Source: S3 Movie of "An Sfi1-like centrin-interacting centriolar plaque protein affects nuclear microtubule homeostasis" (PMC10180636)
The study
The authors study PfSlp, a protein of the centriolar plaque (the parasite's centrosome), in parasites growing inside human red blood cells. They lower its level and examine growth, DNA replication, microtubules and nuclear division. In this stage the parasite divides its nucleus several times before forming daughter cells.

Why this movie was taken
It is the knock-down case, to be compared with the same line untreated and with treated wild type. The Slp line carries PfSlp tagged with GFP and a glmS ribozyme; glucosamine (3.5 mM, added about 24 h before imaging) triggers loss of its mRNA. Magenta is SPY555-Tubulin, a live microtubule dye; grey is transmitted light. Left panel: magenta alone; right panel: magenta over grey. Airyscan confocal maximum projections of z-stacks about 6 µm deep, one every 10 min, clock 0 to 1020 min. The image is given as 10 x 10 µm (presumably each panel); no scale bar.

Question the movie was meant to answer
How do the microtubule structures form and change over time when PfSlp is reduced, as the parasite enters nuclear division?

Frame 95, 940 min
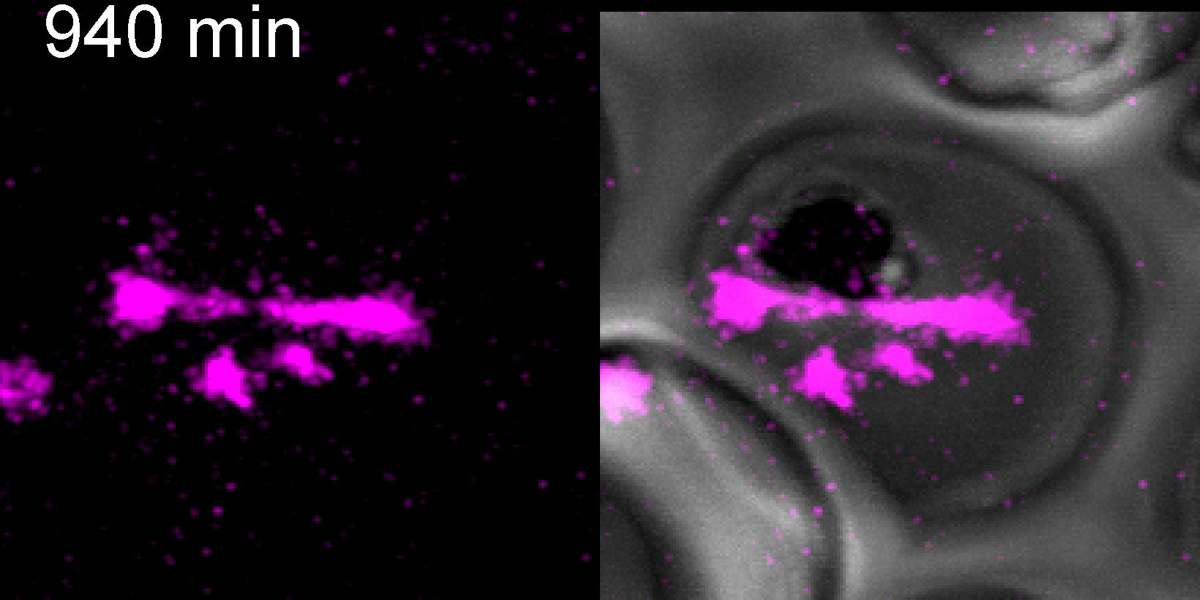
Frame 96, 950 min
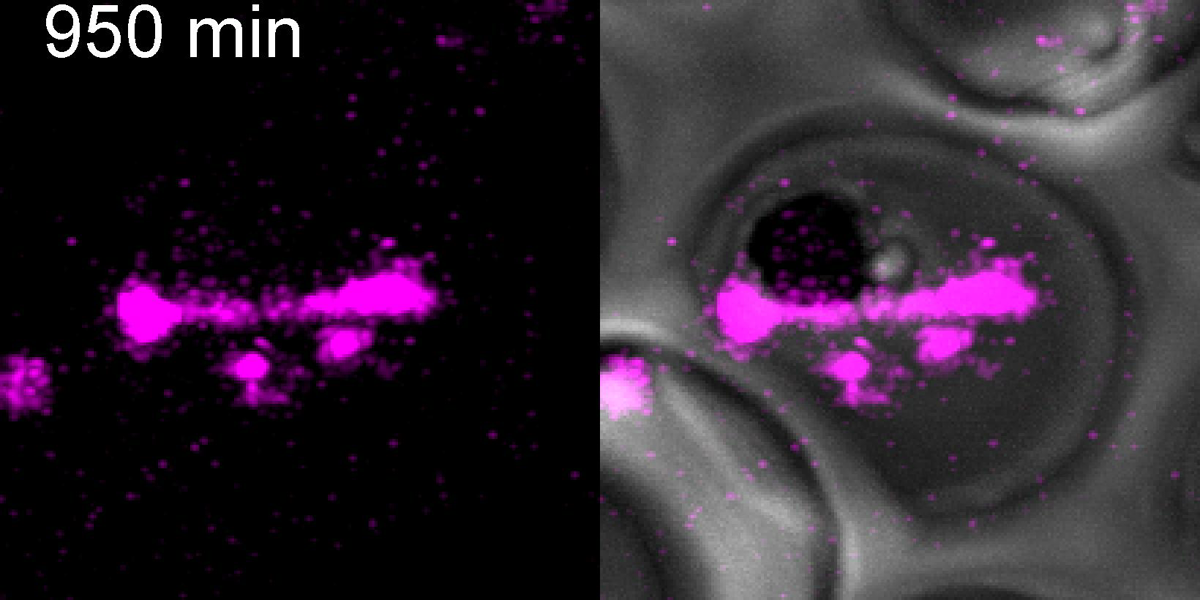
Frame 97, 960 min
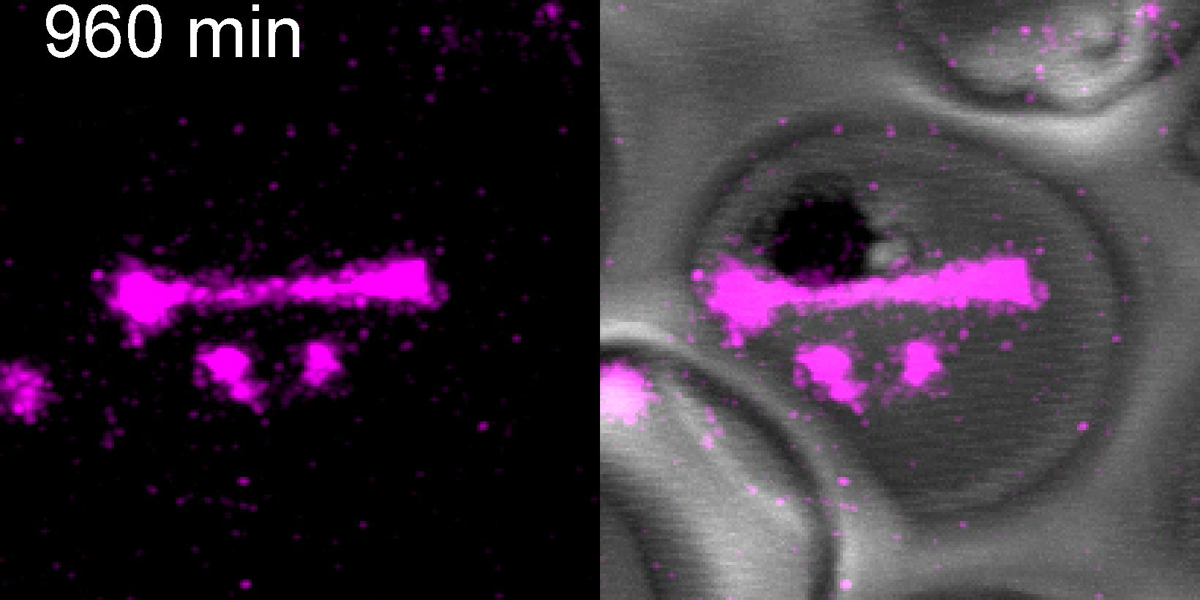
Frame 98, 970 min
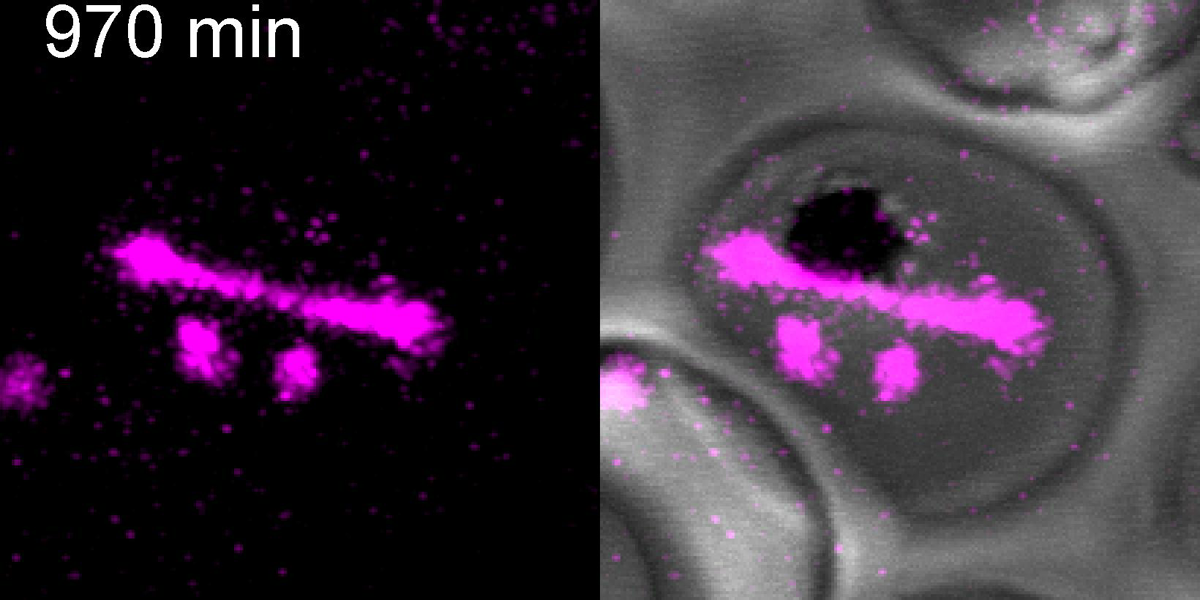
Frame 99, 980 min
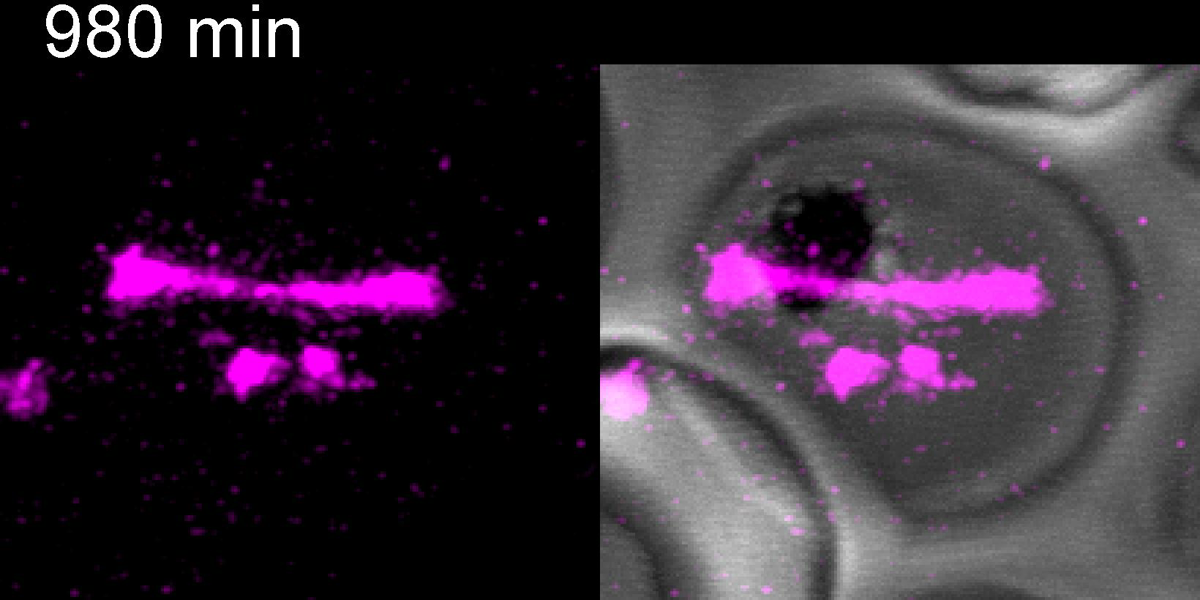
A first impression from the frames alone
The two side foci stay roughly centred on the rod's middle and mostly parallel to it, suggesting a second, shorter bipolar set of poles. From 950 to 1020 min the two foci usually sit about 1.5-1.7 µm apart, about 1-1.5 µm from the rod, on the same side, with their midpoint close to the rod's midpoint in most frames (offset most clearly at 970). They persist while small clusters come and go. At 980 they approach to about 1.1 µm and then return, partly independently of the rod. Debris or bundles shed from one end would not be expected to keep a centred, paired arrangement. Inference: they may be one duplicated plaque pair or two poles of a second spindle, in the same nucleus or a neighbouring one. No bridge joins them, and projection can create apparent symmetry.

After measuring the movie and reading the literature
Two extra microtubule clusters beside a stalled spindle
In one filmed malaria parasite with reduced Slp, two small microtubule clusters appeared beside a long spindle and stayed for at least 80 minutes; they may be extra organising centres, but their apparent symmetry is no better than loose chance and their nature was not tested.

What could not be tested comes first: this movie has no DNA, centrin, envelope or depth information, and it is one cell. Whether the clusters are centriolar plaques, and whether they share a nucleus with the rod, is untested.

After PfSlp is reduced, this parasite forms a spindle, stalls, and makes a long rod that does not resolve. Two smaller tubulin clusters then stand on one side of it in 9 of 9 frames from 940 to 1020 min, 1.2-1.7 µm apart and 0.6-1.5 µm from the rod axis. Drift is small; the display is clipped, so brightness is not used.

The symmetry does not hold up. The midpoint offset runs from -0.21 to +0.52 µm and is worst at 1020 min, not 970. The pair is not shown to turn with the rod (r=0.38, p=0.17), and simple random placement gives such centring or alignment 13-14% of the time. The left cluster starts as a side arm at about 850 min nearer the right end and becomes more central as the rod lengthens; it is separate by 920. The right one is separate at 940. It may come from a protrusion on the right-end lobe at 910-920, but is not visible at 930, so that link is inferred. No bridge joins the two. One short second spindle is therefore unlikely, about 10%.

The other knock-down movie, S5, has a DNA dye. Its DNA stays one connected mass in 12 of 12 late frames, with three tubulin objects touching it in 3 of 12. But the dividing control S4 also gives one projected mass in 8 of 14 frames by the same measure, so this is weak evidence for one nucleus. No other movie (0 of 4) has a centred pair beside a lasting rod; control S1 briefly shows a spindle beside other clusters.

I still favour extra organising sites, at 40%, over bundles without plaques (30%), separate nuclei (25%) and dye artefact (5%). Bundles gain support from the paper's own protrusions, 18/40 knock-down against 6/42 control spindles.

I found no mention of the side clusters in the source; Fig 4A seems to stop before them, and the authors lacked plaque markers to test duplication. The nearest precedent is MCMBP depletion, with two spindles and four MTOCs inside one envelope. What remains new is an unmarked live sequence in one Slp knock-down cell: a lead for a centrin and envelope test, not a result.

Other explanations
1) Side bundles of the spindle that bend or detach, without their own plaque: 30%. For: the left focus begins as a protrusion of the rod, and fixed knock-down spindles have protrusions in 18/40 against 6/42 controls. Against: compact, with clear gaps, 80-100 min.
2) Spindles of one or two other nuclei already separated: 25%. For: S1 frames 44-50 resemble it briefly; authors treat foci number as nuclei number; single projected DNA masses are uninformative. Against: no earlier full division of the rod is seen in the frames viewed. Untestable without DNA.
3) Dye aggregates or drift: 5%. Shifts are small, foci are far brighter than background specks.
Separately, chance or projection suffices for the arrangement (13-14%).

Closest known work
Nearest: PMC8620465 (opened), MCMBP-depleted P. falciparum, expansion microscopy with envelope stain: nuclei with two mitotic spindles and four MTOCs, or two hemispindles, in one envelope. Same: several microtubule structures after failed fission. Left as new here: only a live sequence of two clusters appearing beside a long rod, in one Slp knock-down cell, without a marker.
PMC10180636 (source, opened): protrusions, late long spindle, continued DNA replication; no side foci found.
PMC4207612 (opened): yeast Sfi1 phospho-site mutants re-duplicate spindle pole bodies (3-4); different perturbation, not depletion.
PMC11237077 (opened): NDC80/Nuf2 loss, aberrant spindles and displaced plaques; no such pair in passages read.
PMC8473725 (opened): normal spindle sequence with the same dye, asynchronous later rounds.
PMC10727503 (opened): normal spindle classes.

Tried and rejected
Drift: small. Clipping: present, so brightness not used. Threshold: positions mostly stable, three frames merge or lose an object. Co-rotation: not significant (p=0.17). Centring and alignment: chance 13-14% in simple 2D models. Pair as one focus splitting: not supported, since they separate at different times and places, though the right focus has a gap at 930. S5 as proof of one nucleus: weakened by running the same DNA measure on control S4, which is also often one component. S2 examined more densely: no persistent rod with side foci.

